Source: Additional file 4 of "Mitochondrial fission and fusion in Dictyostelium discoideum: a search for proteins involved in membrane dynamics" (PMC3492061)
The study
The authors film mitochondria in living Dictyostelium cells and count fission (one organelle becoming two) and fusion (two becoming one) in wild-type cells and in strains lacking MidA, CluA, or one of two dynamin-related proteins, DymA and DymB. Organelles that only met or parted briefly and were back in their original state by the next frame were not counted.

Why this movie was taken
It is the example for the dymA- strain, which lacks dynamin A. Mitochondria are stained with MitoTracker Red CMXRos (red). Single panel; one confocal plane, 63X objective, optical depth 1.1 µm, no averaging, so organelles can move in and out of focus. Images were taken every 677.38 ms; the printed clock (min:s) runs from 00:00 to 00:59. Scale bar 5 µm. The white circle and white box were added by the authors to mark regions of interest.

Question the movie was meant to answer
What do mitochondria look like and how do they behave over time in cells without DymA, and is any fission or fusion visible, particularly in the marked regions?

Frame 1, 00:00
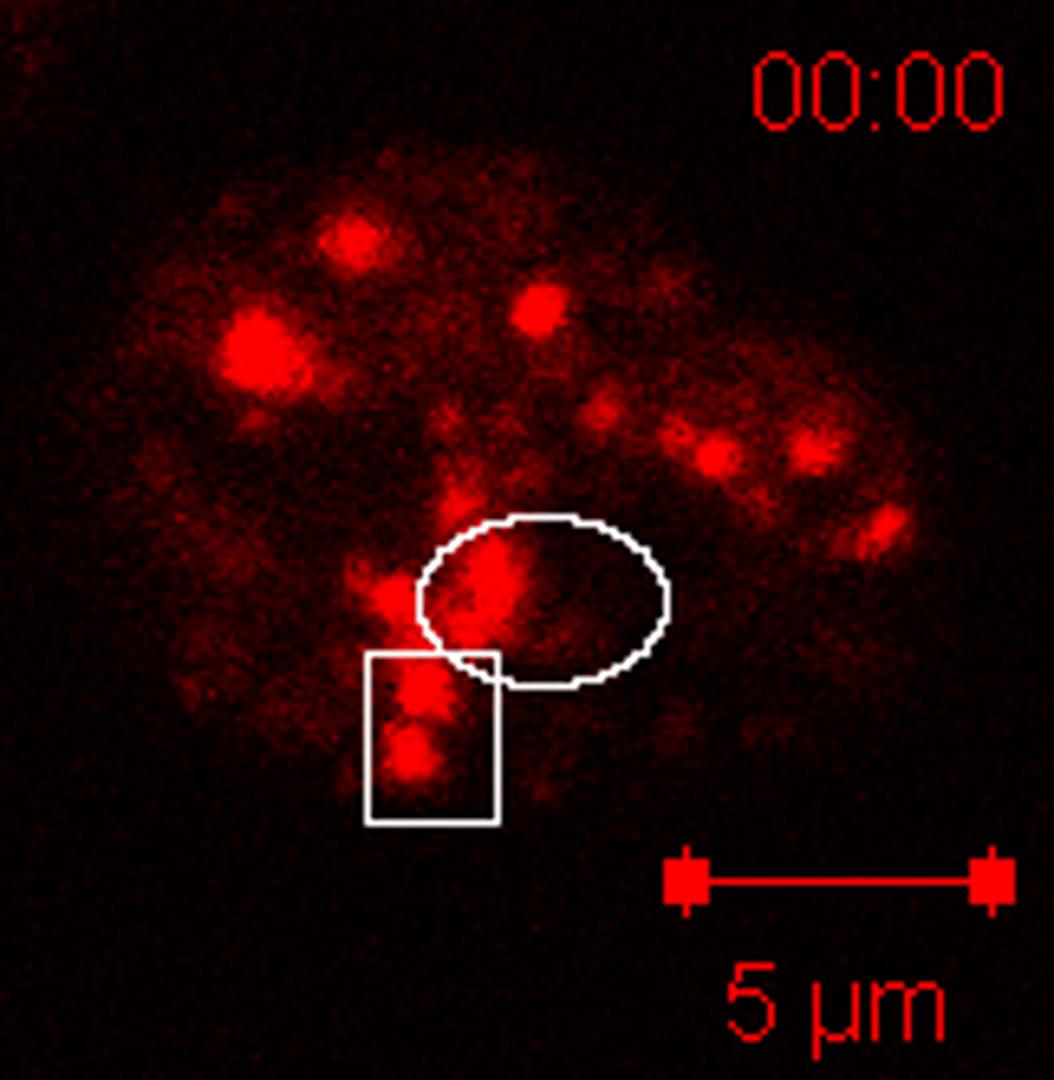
This is a single *Dictyostelium* amoeba, about 13 µm across, whose mitochondria have taken up MitoTracker CMXRos, a dye drawn into the matrix by the membrane potential, so the stained organelles were energised when they loaded it. Unlike the branched networks of many animal cells, mitochondria in this amoeba are usually separate spheres and short rods. They move through the cytoplasm, and when they meet they may fuse and mix contents; fission divides them again. In animals and yeast, dynamin-family GTPases constrict the outer membrane for fission and related GTPases drive fusion. This cell lacks DymA, so the movie asks whether either process continues without it.

At the start the mitochondria are mostly discrete, compact bodies of roughly 1 µm, with a larger one, about 1.5 µm, near one edge and several strung along the opposite arm of the cell. Loss of DymA has therefore not left this cell with one continuous network. Near the cell's middle, several organelles crowd together: an elongated mass about 2 µm long lies in the circle, and two bodies sit end to end in the box. They could be joined, dividing or merely touching; at this resolution, one image of a thin optical slice cannot tell. The dim haze is probably out-of-focus mitochondria and unbound dye, and the dark areas may be nucleus or vacuoles.

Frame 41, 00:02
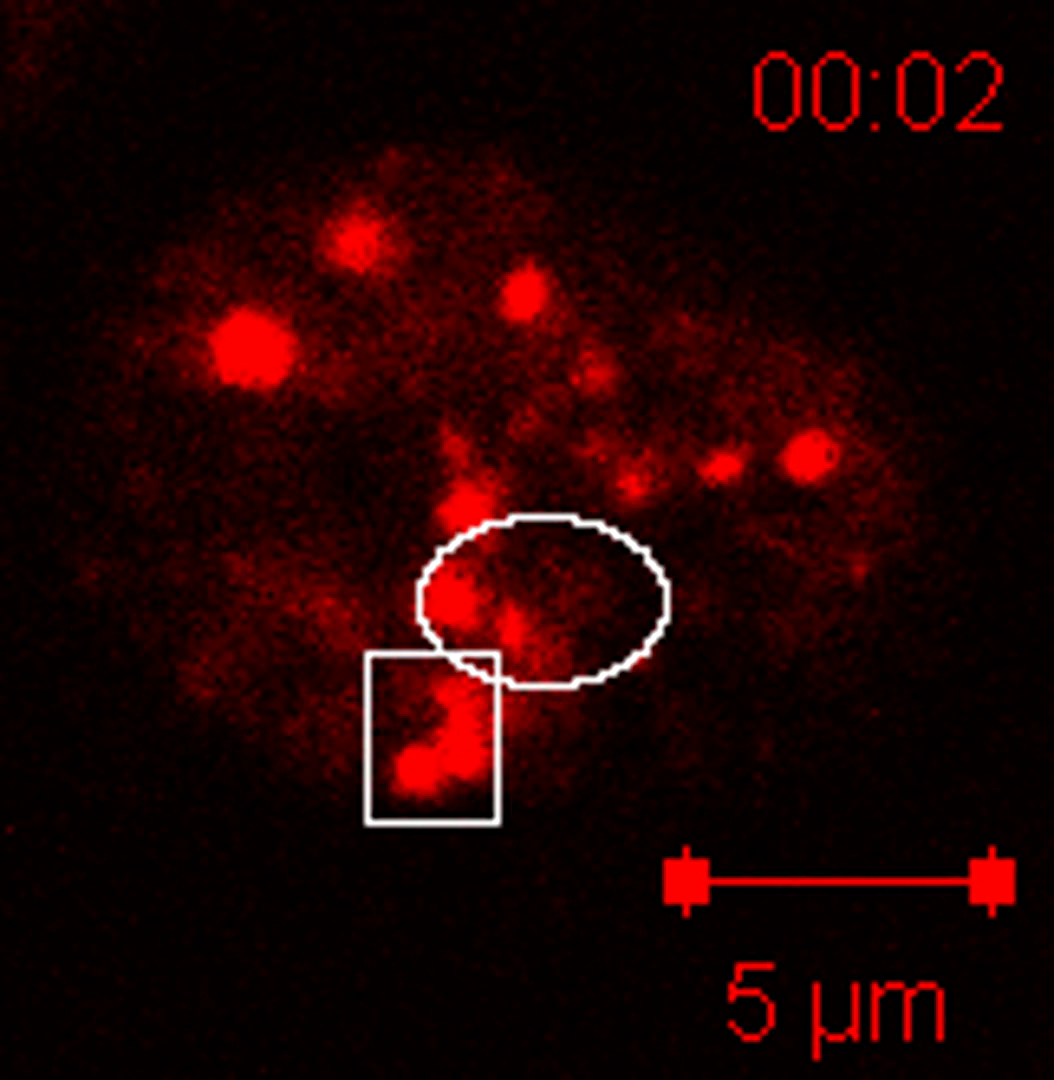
In the cell's middle, one mitochondrion may have divided without DymA. The elongated mass in the circle holds together briefly, then by 00:01 resolves into a small upper body and a lower one about 1.1 µm apart. They stay apart through the following images, so this is more than a flicker. Both pieces dim strongly as they part, however, so the mass is also leaving the focal plane, and two stacked mitochondria could come apart this way too. A mitochondrion from just outside the circle then moves in over the upper piece, so the larger body there now is probably this neighbour.

In the box, the gap between the two end-to-end bodies closes by 00:01, but by 00:02 the chain has three lobes, bent into an L. A third mitochondrion, probably from the circle's lower edge, has therefore lined up with the first two, or a body that only looked single has shown its parts. Moving as one is compatible with fusion, but necks remain between lobes, so tight contact is still possible.

Elsewhere, mitochondria along the arm shift and regroup, and the outermost leaves the focal plane, while the large one near the opposite edge barely moves. Transport is therefore active but uneven.

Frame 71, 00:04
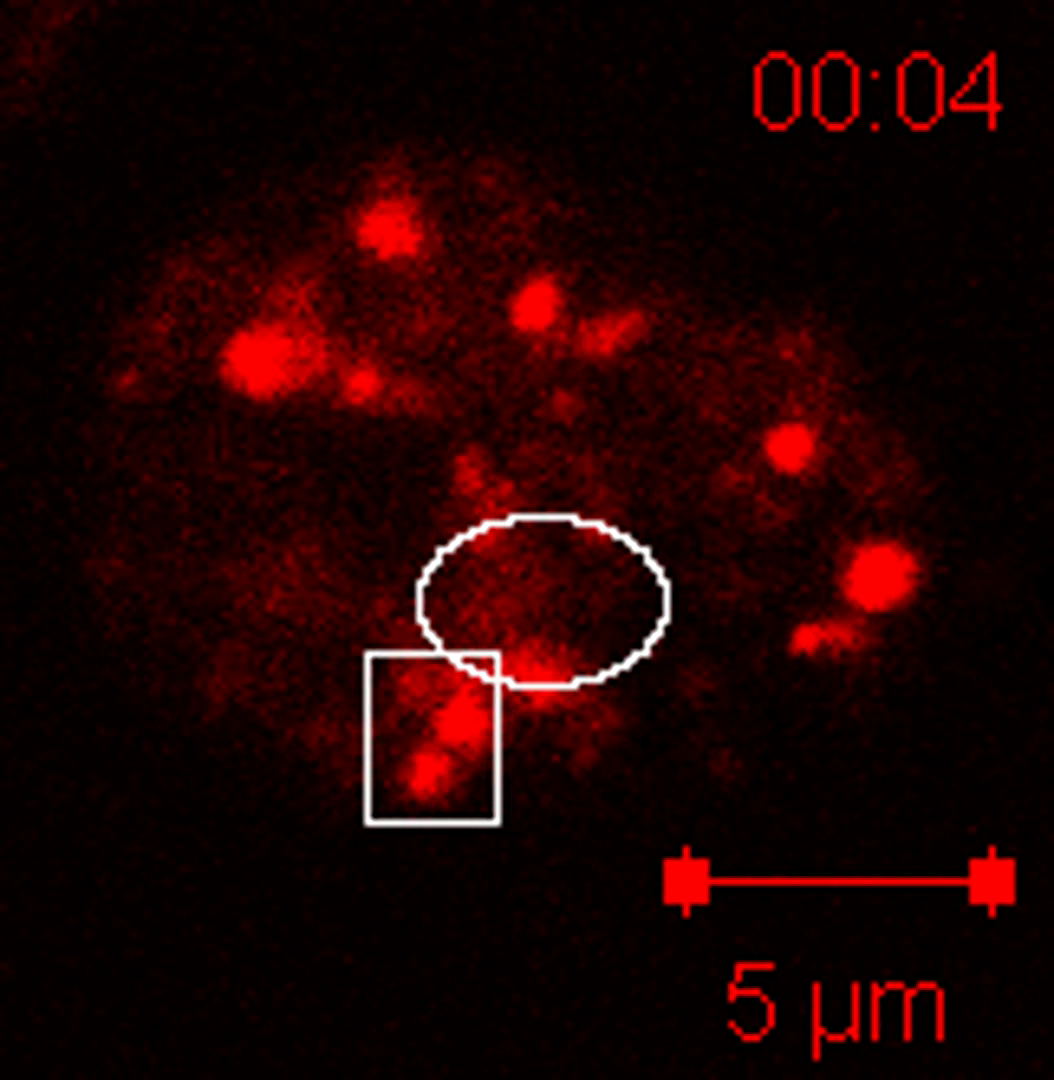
The mitochondria are moving in depth as well as sideways, which limits what can be called fission or fusion. Both bodies in the circle dim together by 00:03, and by 00:04 only haze and a blurred patch at its lower edge remain. They have probably left the optical slice, so the earlier division stays possible but can no longer be checked by following its products.

In the box, the L comes apart at its upper arm, which dims from 00:03 and by 00:04 is only a faint body beside the box's upper corner. That arm was therefore probably a separate mitochondrion in contact with the others. The remaining two lobes lie about 1 µm apart and are joined by a narrower, dimmer waist. They may be a partly merged pair, a new constriction, or two touching organelles starting to part.

At the arm's edge, a small mitochondrion appears and then shows as a short rod. A body about 1.2 µm wide then appears beside it within one image interval, too abruptly for growth, so it probably moved into focus. Two smaller organelles further up the arm fade away.

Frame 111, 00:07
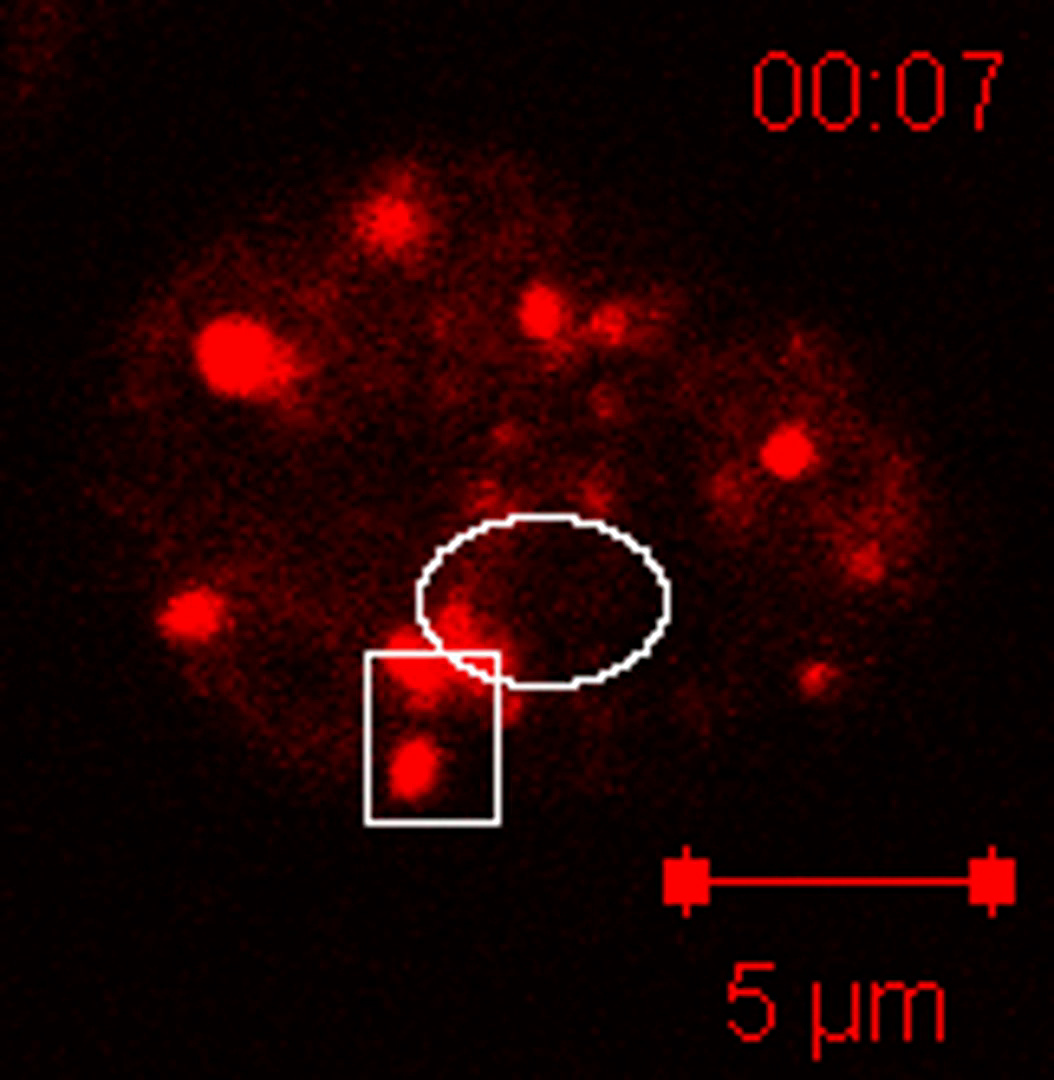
The boxed pair comes apart, giving the strongest candidate so far for a division without DymA. The narrow waist of 00:04 is replaced by a dark gap at 00:05. The gap persists to 00:07 while the centres move from about 1.0 µm to 1.9 µm apart at 00:06, then back to about 1.7 µm. This outlasts a one-image flicker. However, the pair began as two bodies and was never shown to share a matrix, so release of two touching organelles fits equally well. A dim neighbour beside the upper lobe may also have come into focus and taken its place.

The upper body now abuts a mitochondrion at the circle's lower edge, which sharpens at 00:05 and shifts toward the box. They form one irregular cluster, but contact or overlap is as likely as fusion.

Along the arm, the large body dims to a small spot within about two seconds, while another mitochondrion brightens at the opposite margin; both are probably crossing the focal plane. The largest mitochondrion stays intact, and its small neighbour fades in place instead of visibly merging.

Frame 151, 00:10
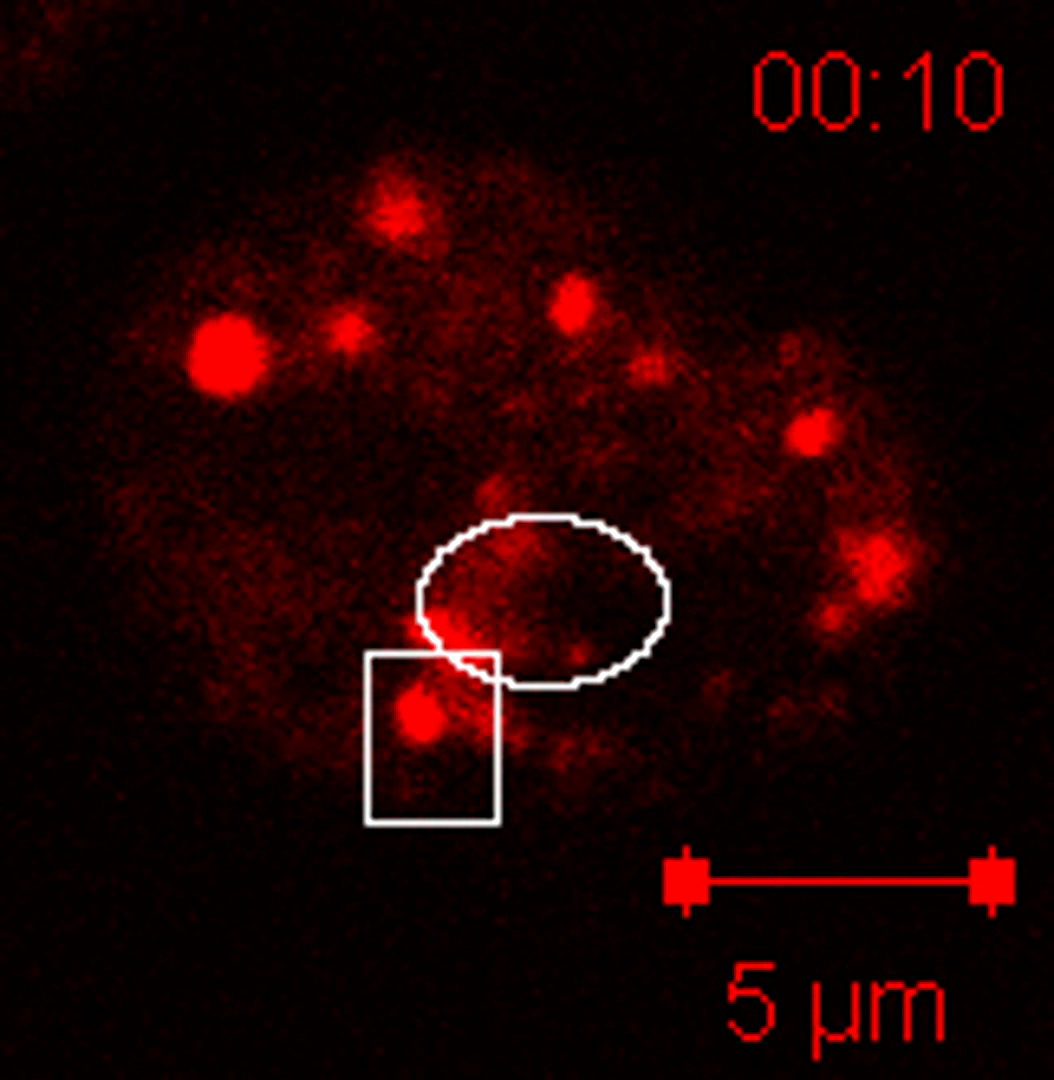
The two boxed mitochondria meet again, giving a candidate fusion without DymA, though the case is weak. At 00:08 the upper body pulls free of the cluster at the circle's edge, which argues that this cluster was contact or overlap and not a fused organelle. It then closes on the lower body, and they form one oblique shape about 1.5 µm long with no dark gap. By 00:09 one end has dimmed, and by 00:10 a single compact body under 1 µm wide remains beside faint haze. A fused mitochondrion could round up, but the loss of area fits better with one partner sinking out of focus. Their quick reunion also makes the earlier separation look more like two organelles parting than division.

The circle's mitochondria blur too, and one at the cell's margin vanishes within about a second, probably by moving in depth. A larger body appears along the arm. The small mitochondrion near the largest one appears already 2 µm away, so nothing shows it budding off.

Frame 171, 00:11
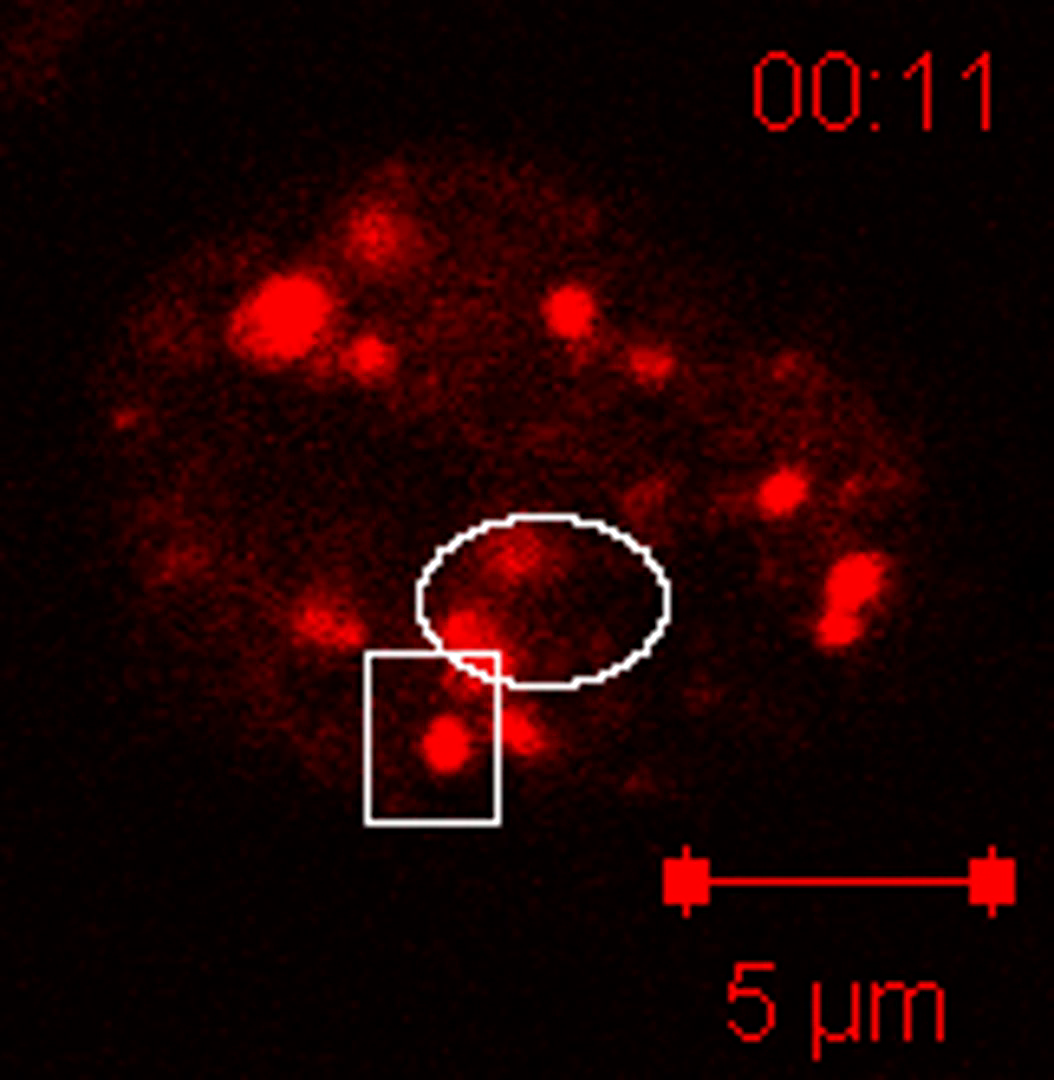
The reappearance of a second mitochondrion beside the boxed one weakens the case for fusion there. Haze next to the compact body sharpens into a separate organelle about 1.2 µm away, just outside the box, which is probably the partner returning to focus, although a different neighbour could have arrived. The circle's haze likewise resolves into two blurred bodies, but the focus gap prevents matching them to the earlier products of division.

At the arm's edge, a large mitochondrion and its small neighbour close from about 1.2 to 0.8 µm between centres and form a two-lobed shape. This is a new fusion candidate without DymA, but the notch between them and a single image of contact fit docking equally well.

The largest mitochondrion, nearly stationary until now, travels about 1.1 µm in under two seconds toward its small neighbour, without visibly merging. Such a quick, directed step suggests motor-driven transport, probably along microtubules, though movement of the surrounding cytoplasm could contribute.

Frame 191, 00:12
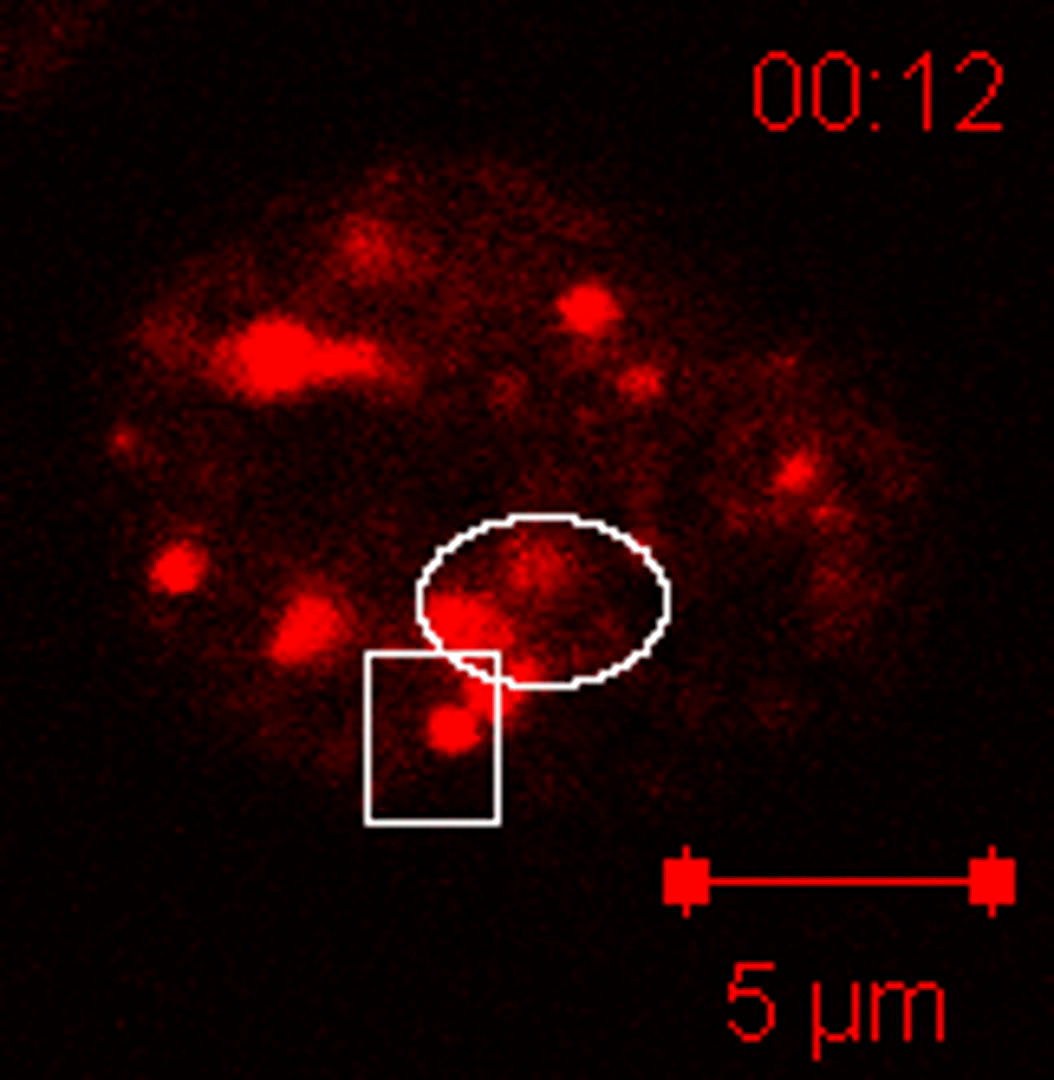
The largest mitochondrion has met its small neighbour, giving the clearest fusion candidate so far without DymA. It shifts about 0.7 µm toward the neighbour's level, and by the next image the gap has closed into a narrow neck. One image later the neck is less distinct and the pair forms a single tapered body. Contact across two images and a smoothing outline fit membrane merger, but overlap in depth could look the same, and this single dye cannot show matrix mixing.

The boxed mitochondrion and its returned neighbour also close up, from about 1.2 to 0.8 µm, and the neighbour now abuts the blurred body at the circle's lower edge. This chain is probably renewed contact, given how readily these organelles parted before.

The two-lobed pair at the arm's edge fades to haze within one image, so its docking or fusion cannot be followed. On the opposite side, two mitochondria sharpen from haze where they lie, probably entering focus and not newly formed by division.

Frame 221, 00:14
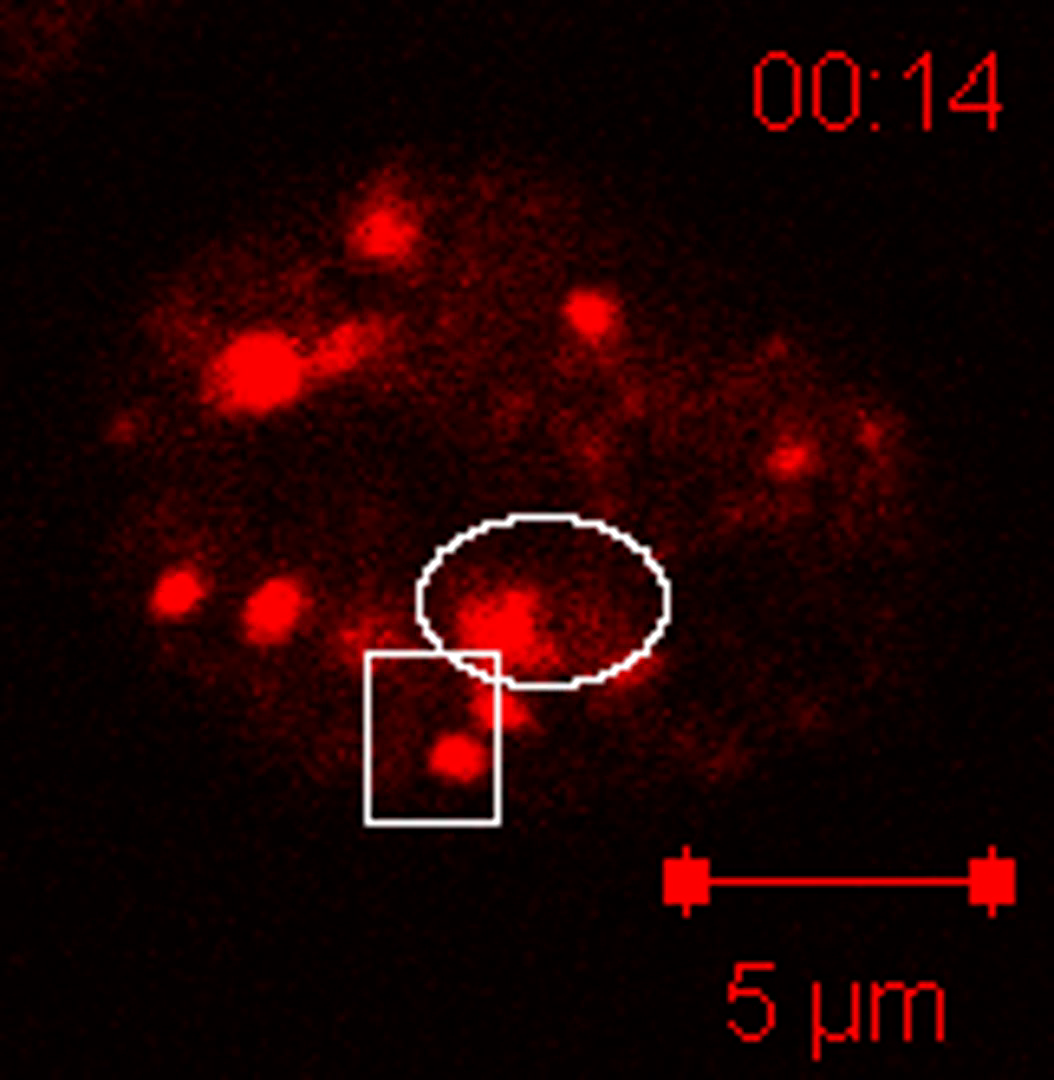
A mitochondrion between the circle and the cell margin has probably become two, giving another possible fission without DymA. It stays a single oblique body into 00:13, then appears as a bright part and a dimmer one about 1.1 µm apart. One image later they are about 1.5 µm apart, with the dimmer part fading to haze. The widening gap fits division followed by one product leaving focus, but two overlapping organelles sliding apart would look the same.

The largest mitochondrion and its neighbour now show a narrow neck again, the dimmer neighbour swinging to an angle. The smoother outline earlier was therefore weaker evidence for fusion than I suggested; a flexible docked pair fits as well, though a thin bridge may remain.

The boxed mitochondrion parts from its neighbour by 00:14 and stays apart in the next image, with a dark gap and about 1.0 µm between centres. Its earlier closeness was therefore contact without stable fusion. In the circle, the two blurred bodies become one irregular mass, but either merger or overlap and focus loss could explain it.

